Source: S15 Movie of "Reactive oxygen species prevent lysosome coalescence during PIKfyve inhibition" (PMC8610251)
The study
The authors block the lipid kinase PIKfyve in cultured cells, expose cells to agents that raise reactive oxygen species, and measure lysosome size, number and movement, together with the microtubule and actin systems.

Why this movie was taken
It belongs to a control experiment with paclitaxel, a drug that stabilises microtubules. RAW 264.7 mouse macrophages were loaded with Lucifer yellow, a fluid-phase dye chased into lysosomes (the authors use this word for a mix of late endosomes, lysosomes and endolysosomes), then treated with 1 µM paclitaxel for 60 min. The caption lists no PIKfyve inhibitor. Companion movies show vehicle and 10 µM paclitaxel. One panel, greyscale: bright signal is Lucifer yellow. Live spinning disc confocal, a single optical plane, one image every 4 s for about 3 min (printed clock 0:00:00 to 0:03:01). Scale bar 7 µm. Thin lines are drawn over the image; they are probably lysosome tracks from Imaris, the tracking software used, but the caption does not explain them.

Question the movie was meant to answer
How do lysosomes move in macrophages treated with 1 µM paclitaxel?

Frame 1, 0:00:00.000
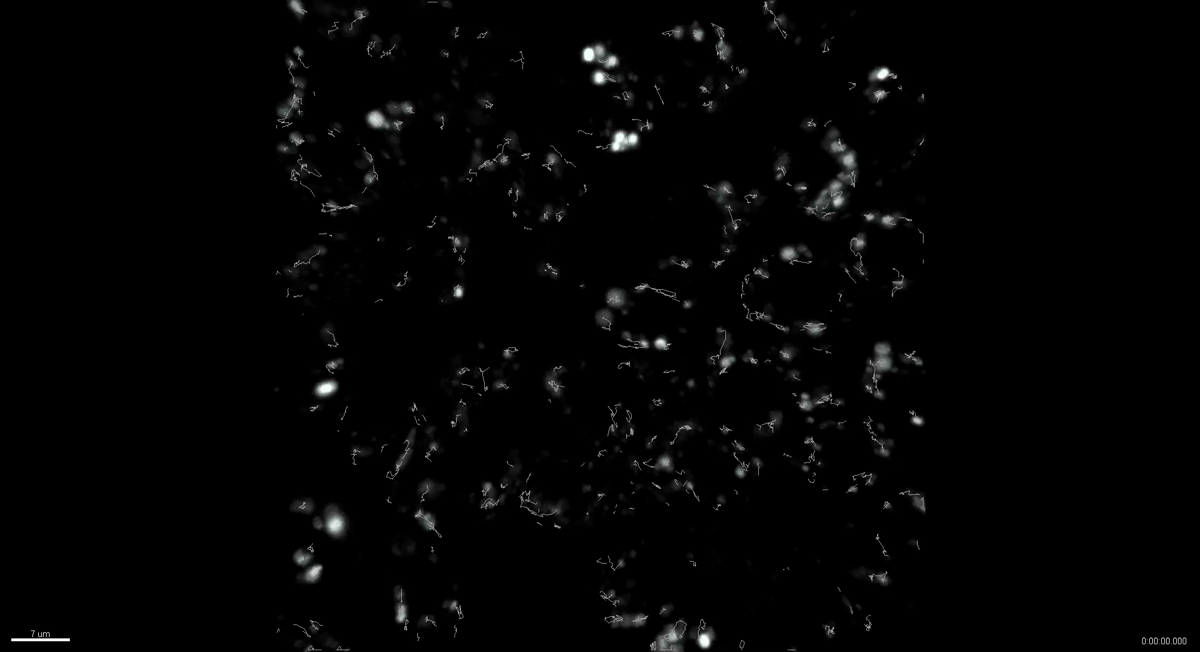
The lysosomes of these macrophages are filled with Lucifer yellow, which the cells swallowed with surrounding fluid and passed along the endocytic pathway. Lysosomes normally travel along microtubules, with kinesins generally carrying them outward and dynein pulling them toward the cell centre. Between runs they pause, jiggle or tether, and their encounters allow fusion and exchange of contents. Paclitaxel binds β-tubulin within the polymer and suppresses microtubule growth and shrinkage. The experiment therefore asks whether lysosomes still move when their tracks persist but turn over less; from other work, paclitaxel can also bundle microtubules.

After 60 min in the drug, the lysosomes remain numerous, separate and dispersed, with some in clusters. Several line curved bands around dark regions roughly 10 µm across, probably nuclei, although neither nuclei nor cell edges are labelled. Their uneven brightness probably reflects different dye loads, as well as position relative to the single optical plane.

The overlaid paths are already drawn at time zero, so they probably summarise the whole recording. If so, most lysosomes will stay in small, tangled territories while a few run several micrometres, some doubling back, as expected of opposing motors on intact microtubules. One frame cannot confirm movement, and microtubules themselves are unseen.

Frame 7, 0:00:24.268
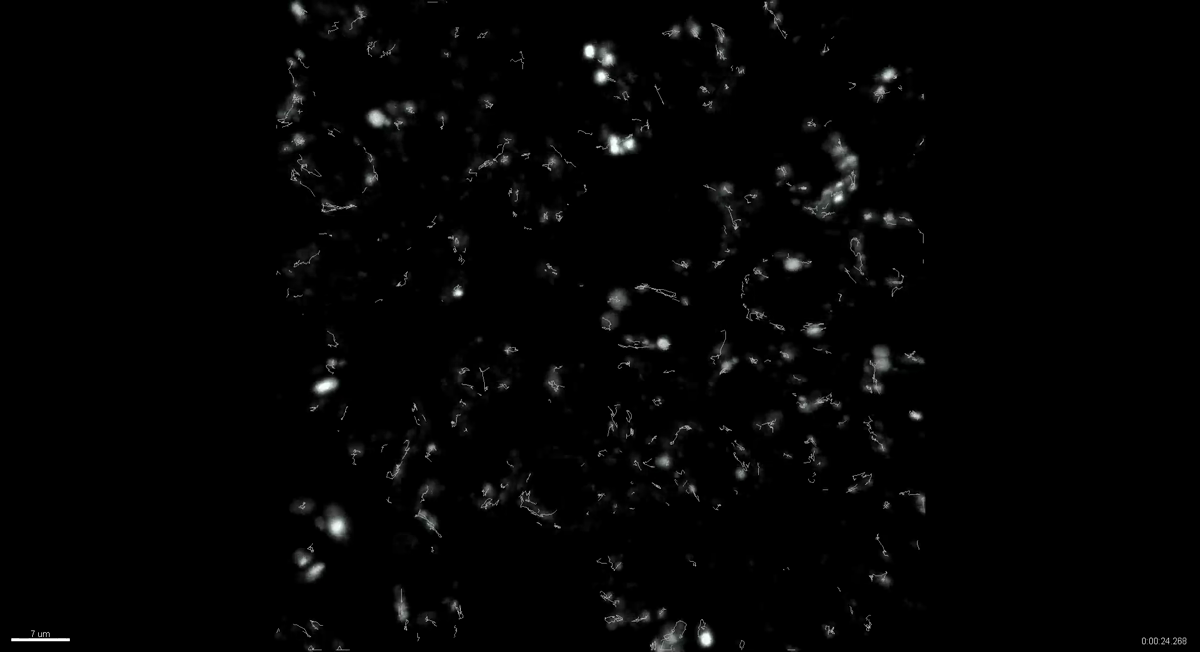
Lysosomes still move after an hour in paclitaxel, though over these 24 s most only jiggle or creep within small territories. The clearest mover, a bright lysosome at the edge of a rounded dark region, probably a nucleus, shifts about 1.3 µm toward that region's interior over roughly 20 s, then halts while most neighbours hold position, so whole-cell drift is unlikely. Its average pace, under 0.1 µm/s, is well below the roughly 0.6 µm/s median of directed lysosome runs in other cells (PMC3908945). It probably reflects short pulls interrupted by pauses or opposing motors, although tethering or cytoplasmic crowding could also slow it.

Its fainter companion becomes hard to separate from it, which could be docking, overlap or movement through the optical plane. In a very bright trio elsewhere, two members press to within about 0.4 µm, then stand about 0.9 µm apart again by 0:24, so they touched or overlapped without fusing. Lysosomes in the crescent-shaped cluster shuffle without dispersing.

The drawn paths have not grown, supporting the reading that they summarise the whole recording. Without the vehicle movie, this slowness cannot be attributed to paclitaxel.

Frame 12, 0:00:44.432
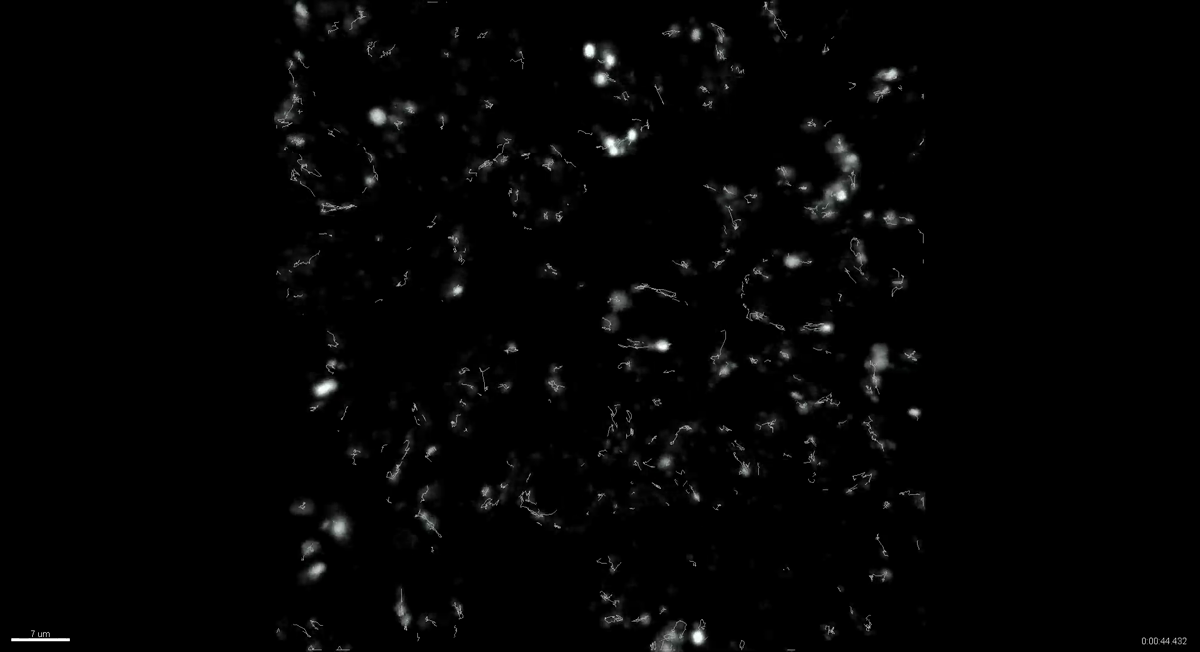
Lysosome transport stays brief and stop-start, with most lysosomes still jiggling in place. Along the lower rim of one rounded dark region, a lysosome broadens and dims, then reappears compact and brighter about 1.6 µm along the rim. It covers this in uneven steps over 20 s, the largest about 0.6 µm in 4 s (0.15 µm/s), while its neighbours hold position. A short motor-driven run along a microtubule skirting a probable nucleus would fit this. A dim body stays behind it on the rim, so part of the smear may be a second lysosome; tilting through the optical plane could also explain the dimming and brightening.

In the very bright trio noted earlier, one member now pulls about 1 µm away from the other two, to nearly 3 µm, while those two stay distinct. Transient contact or overlap therefore fits better than fusion. The crescent cluster rearranges internally but stays together, perhaps because its members are tethered or crowded. Stabilised microtubules evidently do not freeze lysosomes, but how far they slow them remains unknown here.

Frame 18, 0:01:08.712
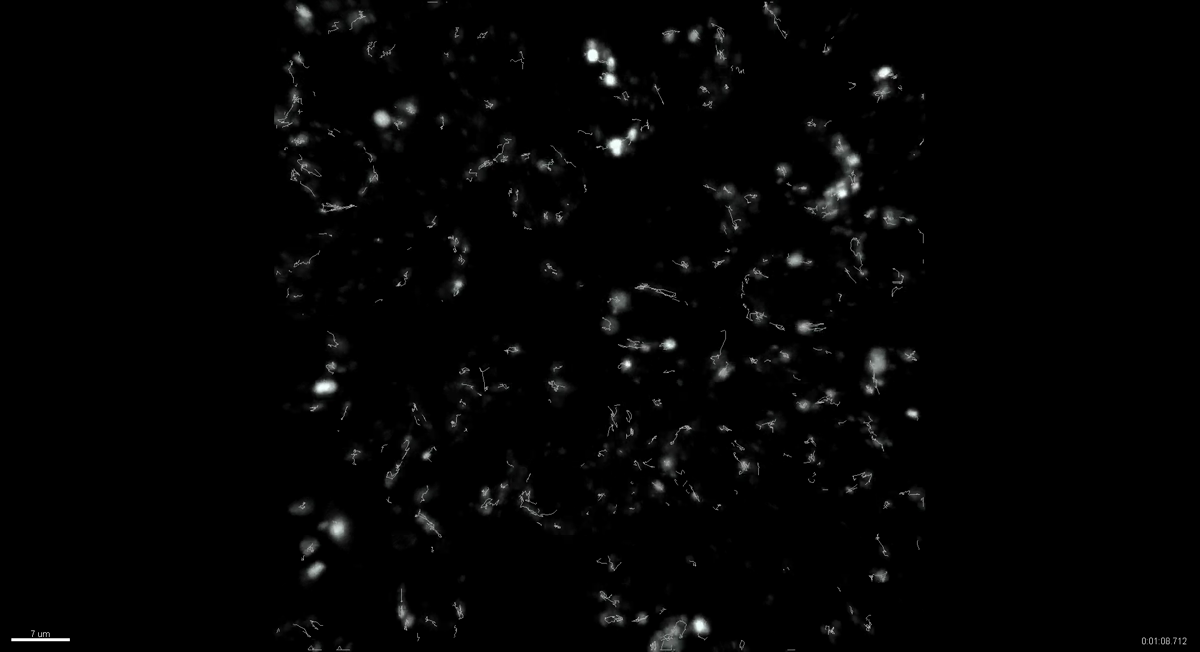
Lysosomes in these paclitaxel-treated macrophages can reverse direction. The one that had run along the rim of a probable nucleus now goes back the way it came: it dims and broadens as it slides about 2.7 µm over 24 s, past its original position, then becomes compact again. Its pace averages about 0.11 µm/s and reaches about 0.2 µm/s in the fastest 4 s step. Back-and-forth travel on one line suggests opposing kinesin and dynein pulls on a persistent microtubule, although tilting through focus or a change in which lysosome is in focus remains possible.

The earlier clear mover on the opposite rim creeps about 0.7 µm along it within 12 s, then slips back slightly. By a neighbouring dark region, a bright lysosome steps about 1 µm within 8 s and stalls, while a dim companion parts from it and moves about 1 µm the other way, so those two had overlapped or touched rather than fused. Beside this pair, a small lysosome brightens abruptly in the last 4 s, more probably by entering the optical plane than by gaining dye. Most others jiggle, and the crescent cluster stays together, so motility remains confined to brief, scattered runs.

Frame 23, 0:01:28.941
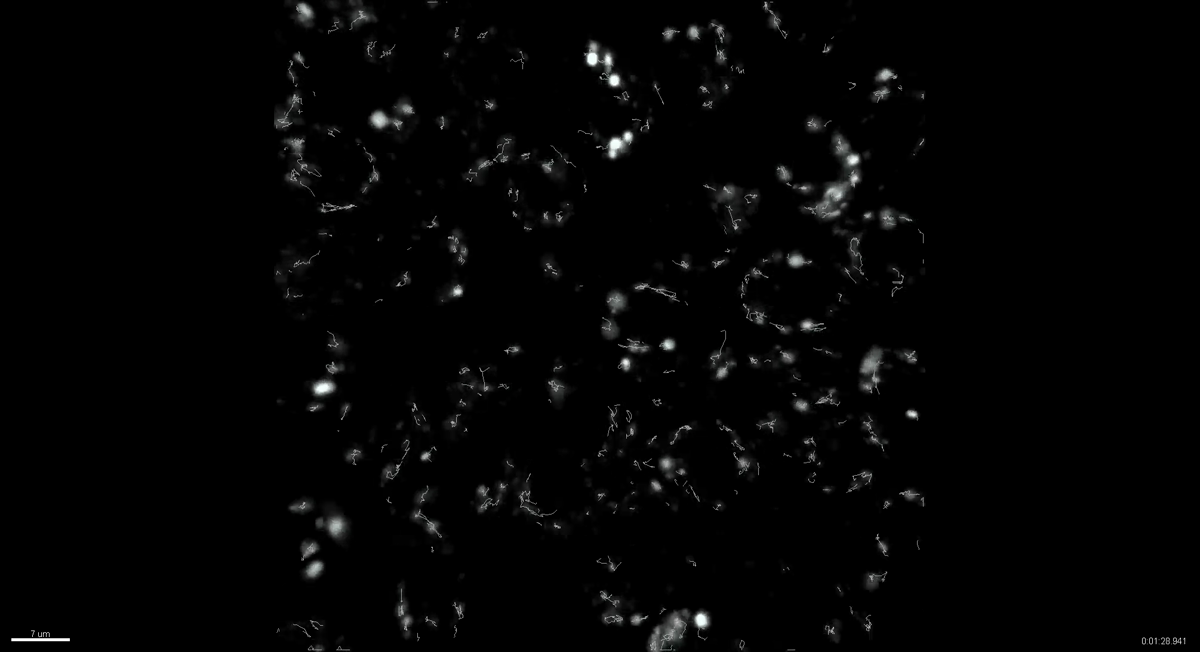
A small lysosome parts from the one that had reversed along the rim of a probable nucleus. It shows first as a dim tail on the brighter lysosome at 1:24, and 4 s later it stands alone about 1 µm farther along the rim, a pace of roughly 0.25 µm/s, while the brighter one shifts only about 0.3 µm. A short motor-driven run by one of two touching or overlapping lysosomes fits this; fission, or release of a tubule, is possible but cannot be told apart in one optical plane.

The earlier clear mover on the opposite rim holds its place. It and the brighter lysosome both moved before, so they are probably pausing, through balanced motor pulls, motor detachment or tethering, rather than permanently immobilised. Elsewhere jiggling continues much as before, with most lysosomes shifting less than about 0.7 µm.

In one very bright group, a smaller lysosome creeps about 0.6 µm until it nears its larger neighbour, but the two remain distinguishable, so this shows contact at most, not fusion. In the group next to it, the members spread slightly. The crescent cluster stays together while its brightest member fades and others sharpen, more likely by shifting through the optical plane than by losing dye.

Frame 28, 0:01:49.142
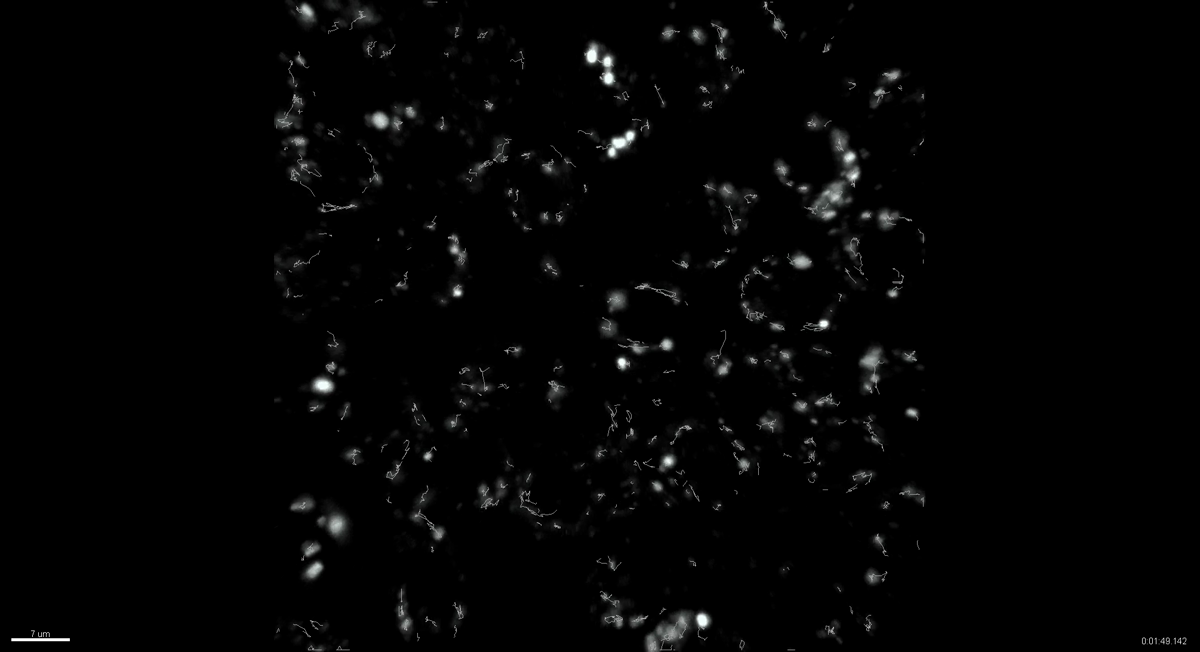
The paused lysosome on the lower rim of a probable nucleus moves again: the one that ran there and reversed earlier now slides about 2 µm along the rim while growing brighter and more compact. It starts within about 8 s and averages roughly 0.1 µm/s, with steps up to about 0.2 µm/s, much like its earlier runs. This supports the reading that its stillness was a pause rather than permanent immobilisation. Motor pulling against drag or opposing motors could produce such a creep, while the brightening probably reflects better focus. The small lysosome that parted from it goes the other way for about another 1 µm, brightens, and settles on the rim by 1:37. Opposite movement of two bodies that had just overlapped points to separate pulls on each.

A lysosome on the opposite rim shifts about 0.6 µm, but those along one side hold position, so drift of the whole cell is unlikely.

In one very bright group, a member shifts about 0.6 µm sideways, lining up beside a companion without closing on it; in the next, three bodies lie in a line, again showing contact without fusion. The crescent cluster persists, and most lysosomes still only jiggle.

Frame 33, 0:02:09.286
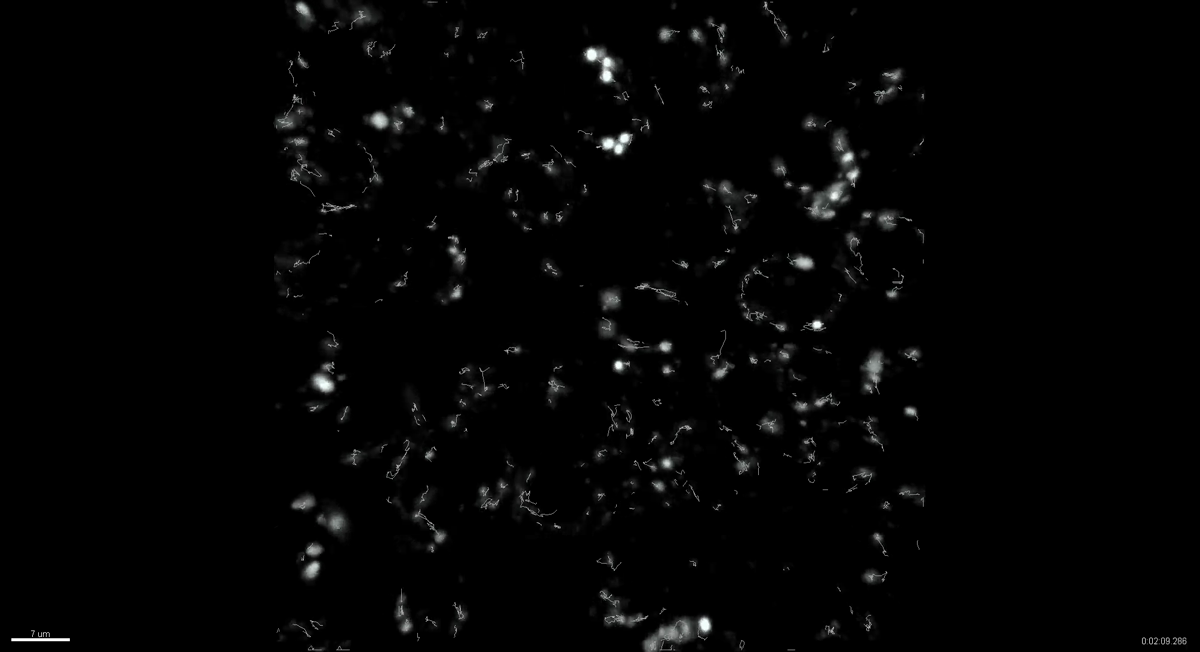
The shuttling lysosome turns back a second time, now at a creep. Having slid along the lower rim of a probable nucleus, it edges back about 0.8 µm in small steps, averaging some 0.04 µm/s and staying bright and compact. The dimmer neighbour on the same rim shifts some 0.5 to 1 µm the opposite way, toward it, so drift or rotation of the nucleus is an unlikely cause. Opposing kinesin and dynein, with neither winning for long, would explain the to-and-fro movement, although recoil of a tether or of the microtubule itself could produce such a small return.

In one very bright group, the three lysosomes that formed a line fold into a triangle within about 12 s, with individual shifts near 1 µm. They remain distinguishable, so they rearrange without visible fusion, perhaps held by contacts or crowding. The crescent cluster stays together while a diffuse part resolves into separate bodies, probably through focus. Most other lysosomes only jiggle.

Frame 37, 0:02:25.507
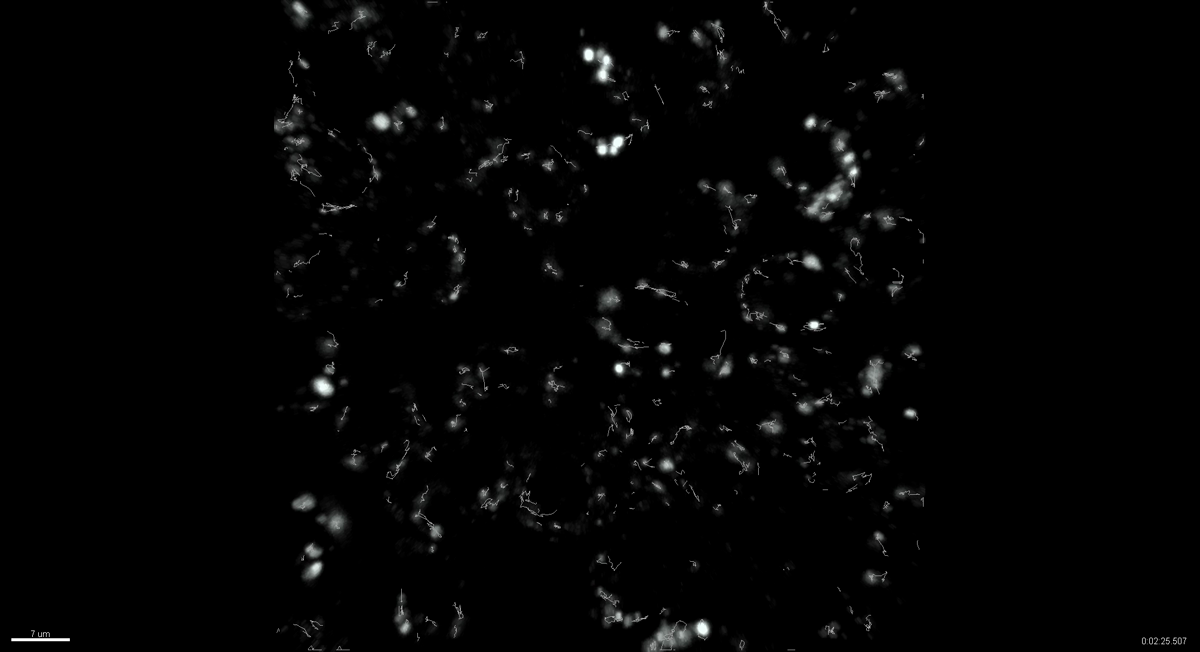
The clearest movement shifts to the opposite rim of the same probable nucleus. There, a bright lysosome advances about 1 µm along the rim in small, mostly same-direction steps, averaging roughly 0.06 µm/s. The lysosome that shuttled on the lower rim now nearly halts, moving only about 0.3 µm. Because lysosomes on one perimeter move so differently, local motor pulling or tethering fits better than rotation of the whole nucleus. Below this nucleus, another lysosome creeps about 1 µm toward the straighter end of a path drawn beside it, possibly the slow start of a run, though this could also be jitter.

In the very bright group that formed a triangle, two members press to within about 0.6 µm, looking like one elongated body at 2:21, then stand about 1 µm apart again by 2:25. Brief contact, docking or overlap could produce this, but completed fusion could not. A faint lysosome at the tip of the crescent cluster brightens and sharpens with little lateral movement, most likely by entering the optical plane.

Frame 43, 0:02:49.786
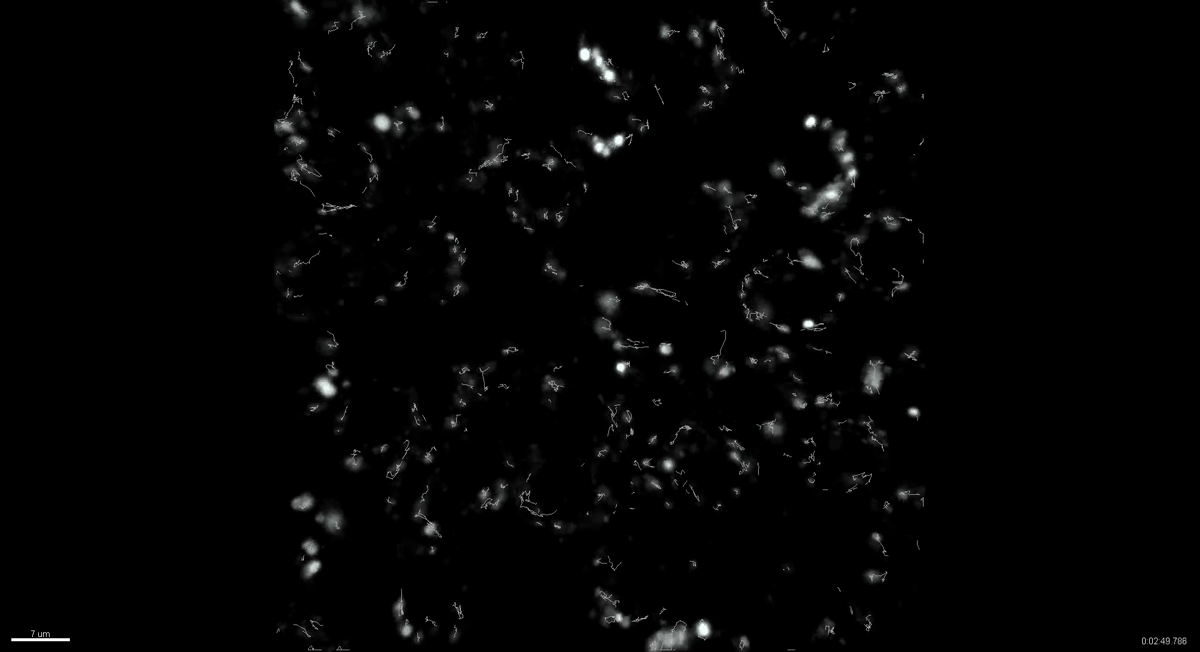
The possible run flagged in the last note did not develop. The lysosome that had crept below the probable nucleus stays within about 0.5 µm, so that creep was more likely jitter or a brief pull. On the nucleus's lower rim, the shuttling lysosome edges only another 0.7 µm or so in its return direction, wavering between steps, and the one on the opposite rim slips back slightly before recovering.

The clearest changes are within clusters. In the very bright group that had formed a triangle, the members first shift together by roughly half a micrometre, then one steps about 1 µm away from the others within 8 s. They all stay distinct, which argues against completed fusion. The neighbouring very bright group straightens from a bent arrangement into a chain, its ends moving about 1 µm farther apart while adjacent members stay close. Contacts or tethers could hold them as motors or cytoplasmic motion pull, but crowding could do the same. The crescent cluster persists.

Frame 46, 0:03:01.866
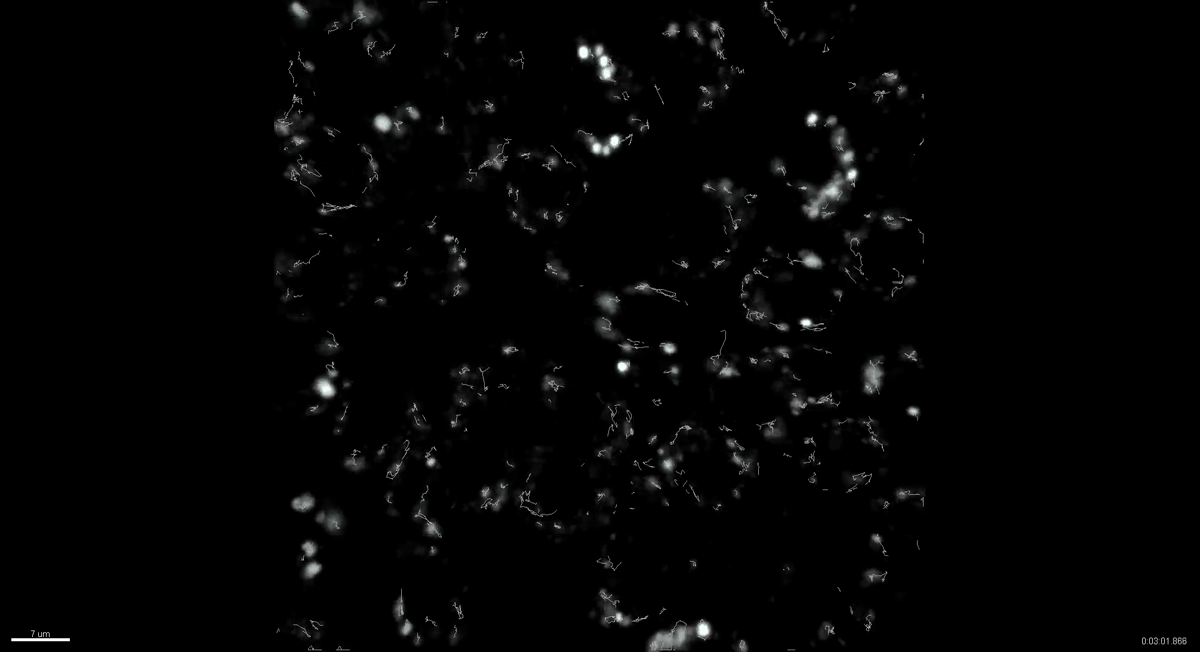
Lysosomes end the recording as they began, mostly jiggling: over these last 12 s no followed lysosome makes a clear run. The one that shuttled along the lower rim of a probable nucleus moves only about 0.3 µm and looks slightly flattened along the rim, probably a small shift in position or focus.

Local rearrangement continues in the very bright chain, which bends again within about 8 s as its members spread into four staggered bodies. A flexible cluster held by contacts or crowding fits better than a rigid row or completed fusion. In the crescent cluster, brightness shifts between members that stay together, most likely through focus.

Across the three minutes, lysosomes in 1 µM paclitaxel kept moving, typically by only about 0.4 µm in 20 s, with a minority making short, reversible excursions of 1 to 3 µm. Stabilised microtubules therefore still permit some movement, probably motor-driven. Lysosomes in the companion vehicle movie move no farther than these, so the confined jiggling is probably their ordinary behaviour under these conditions rather than an effect of paclitaxel, although one field per condition cannot settle that.

